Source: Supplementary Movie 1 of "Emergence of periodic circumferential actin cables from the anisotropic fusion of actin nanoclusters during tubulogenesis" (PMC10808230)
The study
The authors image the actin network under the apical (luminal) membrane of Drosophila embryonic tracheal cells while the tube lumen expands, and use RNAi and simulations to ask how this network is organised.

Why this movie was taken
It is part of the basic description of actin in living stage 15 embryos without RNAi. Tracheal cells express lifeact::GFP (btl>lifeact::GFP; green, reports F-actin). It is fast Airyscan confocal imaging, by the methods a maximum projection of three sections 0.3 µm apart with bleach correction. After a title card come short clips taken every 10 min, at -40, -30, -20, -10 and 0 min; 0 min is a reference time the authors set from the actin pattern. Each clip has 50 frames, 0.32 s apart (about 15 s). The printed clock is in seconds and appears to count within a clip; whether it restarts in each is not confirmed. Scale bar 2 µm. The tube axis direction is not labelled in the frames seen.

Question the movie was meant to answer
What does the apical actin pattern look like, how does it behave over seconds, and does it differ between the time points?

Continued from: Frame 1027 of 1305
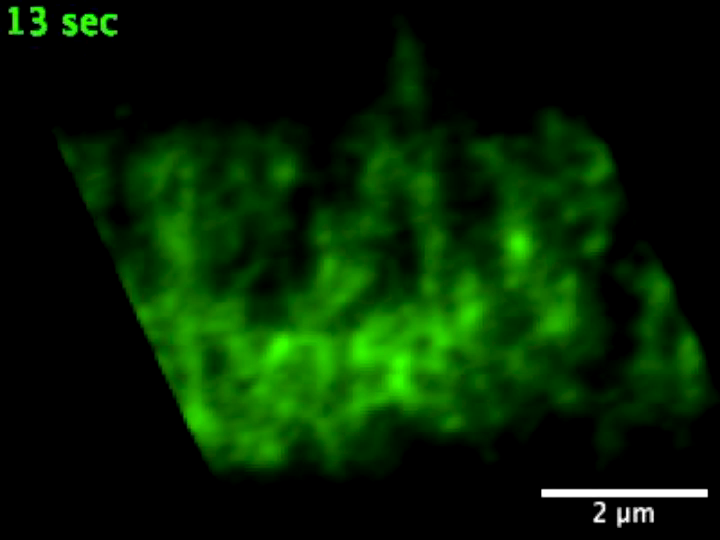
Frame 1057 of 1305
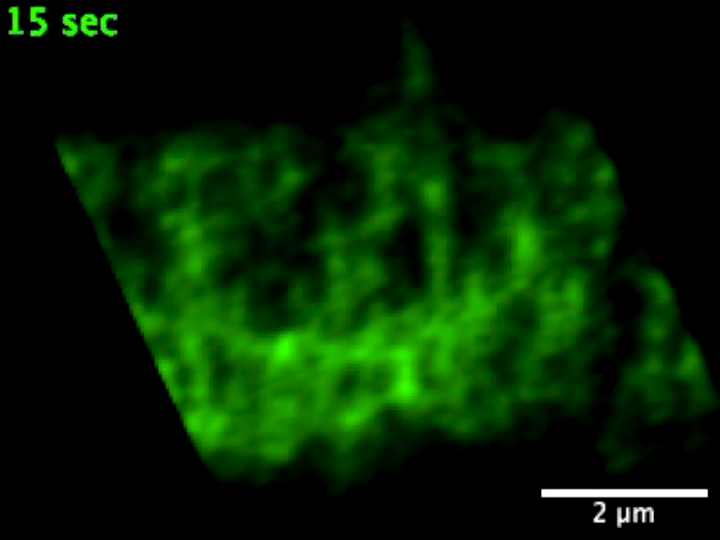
Ten minutes before cable formation, the tracheal cortex ends this burst with a few F-actin bands still on course while material redistributes within them. The narrow middle line, beaded at 13 s, is a more even streak about 1.2 µm long by 15 s, reaching the meshwork between actin-poor gaps. Having lasted since about 7 s in this narrow form, it is probably held by crosslinking that tolerates turnover. The round upper focus of the slanted streak dims and lengthens to about 0.6 µm in the band direction, so actin may be spreading from cluster to line, though new polymerisation beside a shrinking cluster would look the same.

Other bands loosen: the line near one end narrows at 14 s, then breaks into beads, and the central patch disperses into a faint, branched track.

The crosswise band is more evenly joined again by 15 s, and its arm still passes the foot of the middle line. Its course therefore outlasts its gaps, so an anchoring role remains possible, although no pulling on it is shown.

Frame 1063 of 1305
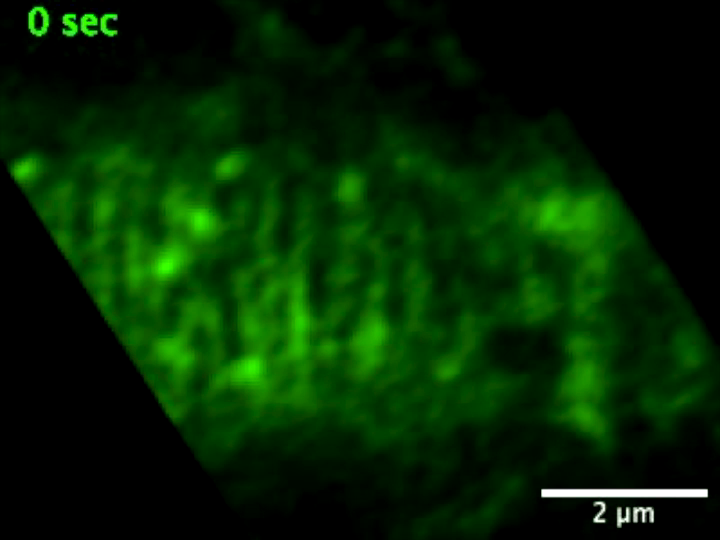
The tracheal cortex now organises much of its F-actin as a repeated series of fine, nearly parallel lines, presumably in the 0 min view because the clock has restarted. At least six lifeact::GFP lines, many about 0.4-0.5 µm apart, share a direction across several micrometres. They are closer and more regular than the -10 min bands, so this is the first pattern I would call a cable array. Crosslinking and bundling, perhaps with myosin sorting, could produce it, but the assembly fell in the unseen gap and this may be another patch.

The array is not finished: most lines are faint, broken or beaded, and the clearest is bright for only about 1 µm. Round clusters persist among and at the ends of lines, so cluster-to-line conversion is incomplete, or some clusters are a separate population. A broader, patchy band about 3 µm long, running with the lines beyond a less ordered area, may be junctional actin rather than a thick cable. Persistence over the coming seconds will test stability.

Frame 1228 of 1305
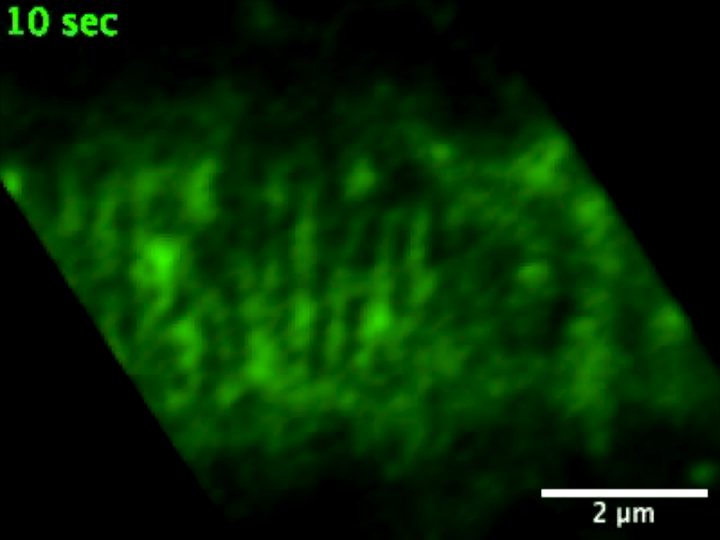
The tracheal cortex keeps its parallel F-actin array for 10 s, so the regular pattern is no momentary alignment. The caption confirms 0 min and calls cable formation completed. Four neighbouring lines in the middle of the surface hold their direction and roughly 0.5 µm spacing, although their beads and brightness keep changing and they blur at 8 s. By 10 s, two that were faint above a cluster are clearer streaks over 1 µm long. Crosslinking probably holds the pattern while filaments turn over, though focus shifts could add to the flicker.

Clusters still reorganise among the lines. Of the bright pair near one end, one strengthens by 5-8 s, then spreads. The other breaks into spots and is replaced by a streak along the line direction by 10 s; conversion or independent assembly would both fit.

At the opposite end, a broad patch disperses within seconds, so order remains regional. "Completed" therefore describes a maintained pattern, not static or continuous cables.

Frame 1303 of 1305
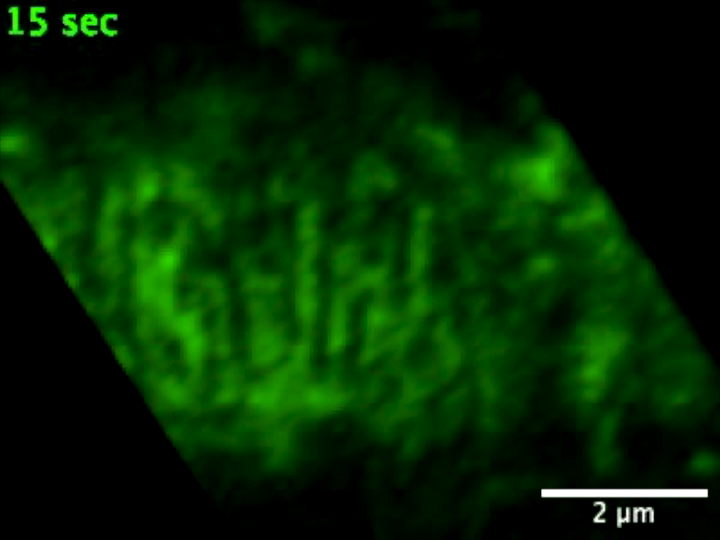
The tracheal cortex ends the burst with its cables maintained and, in places, more even, while neighbouring clusters lose their compact shape. A central F-actin line, in two segments at 10 s, is one fairly even streak about 1.8 µm long by 15 s: its bright lower core fades from about 11 s while its upper part strengthens. Actin may be spreading along an existing track, though local loss and assembly would look alike. A parallel line about 1.3 µm away keeps its course. The bright cluster between them spreads from 11 s and is replaced by thin, partly hooked streaks by 13-15 s.

Near one end, two clusters about 1 µm apart become bridged by 11-12 s into a kinked band about 1.6 µm long. The two foci remain distinguishable to 15 s, so this is linking rather than complete fusion, unlike the compact merger at -40 min. The band lies some 25° off the cables, so it gives no clear sign that aligned filaments guide the joining.

Actin also collects crosswise where several lines end, perhaps as an anchor or junctional actin.

Across the clips, a restless clustered cortex gives way to a dynamic parallel array. Cluster-to-line conversion is plausible, but the unseen gaps and lack of a myosin or crosslinker marker leave its cause untested.

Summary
Tracheal cells line their lumen with a thin apical F-actin cortex. In this movie its pattern shifts from clusters to parallel cables over 40 min while its actin keeps remodelling. At -40 min, lifeact::GFP shows a changing mesh with longer-lived clusters. Some clusters fade or brighten in place, and two merge into a compact focus by 15 s. At -30 min, short rows lying mostly along the strip collapse within seconds into a branched aggregate, and one cluster travels about 1 µm. At -20 min, streaks running across the strip appear; some last the full 15 s, while others break up. At -10 min, several bands keep their course as beads join and separate within them, and actin builds up crosswise at the foot of a narrow line. At 0 min, parallel lines about 0.45 µm apart persist through the burst. Crosslinking, myosin pulling and turnover probably all contribute, but none is directly shown. The build-up itself fell largely in the unseen ten-minute gaps.

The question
The movie answers the descriptive question clearly for this one example, but the mechanism only partly. The apical actin is a clustered, irregular mesh with little directional order at -40 and -30 min (frames 82-568). It has patchy, locally stable streaks across the strip at -20 min (571-814), persistent but uneven bands at -10 min (817-1057), and a parallel array at 0 min (1063-1303). The clearest step in alignment lies between -30 and -20 min: averaging each clip over 15 s strengthens the common direction from -20 min on, but not before. Over seconds actin is dynamic at every stage. What increases is the persistence of line positions: after about 13 s, the profile across the lines correlates with itself at 0.56 and 0.58 at -40 and -30 min, 0.70 at -20, 0.79 at -10 and 0.81 at 0 min. The full two-dimensional pattern at 0 min is still only 0.53 correlated, no more than at -30 min (0.56). Because clips cannot be linked, possibly show different patches, and may vary in depth, cluster-to-cable conversion remains plausible rather than proven.

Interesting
1. Line positions outlast the actin in them. At 0 min the lines stay in register while beads and clusters inside the array remodel about as much as at earlier stages. Rapid exchange on a fixed template, in the membrane, matrix or a crosslinked core, could explain this. In other work, apical matrix and tracheal actin do influence each other [PMC4764556]. Confidence is moderate for the pattern, low for a template. FRAP on single lines, with and without a disrupted matrix or depleted crosslinker, would test it.

2. Joining clusters do not always end alike: two merge into a compact focus at -40 min, whereas two at 0 min are only bridged into a kinked band that lies off the cable direction. Surrounding order may resist complete merging. Confidence is low, with so few events. Tracking many encounters, with and without acute myosin or crosslinker inhibition, would test it.

3. Several lines end at crosswise actin at -10 and 0 min, and at -10 min this actin extends past the foot of a line as the line narrows, then stays. It could be a junctional anchor or unsorted cortex. In larval trachea, weakening adherens junctions breaks the continuity of actin bundles between cells but leaves them perpendicular to the tube [PMC4764556], so junctions may join lines without setting their direction. Confidence is moderate for the association and low for anchoring. Co-imaging E-cadherin and laser-cutting the band would distinguish these.

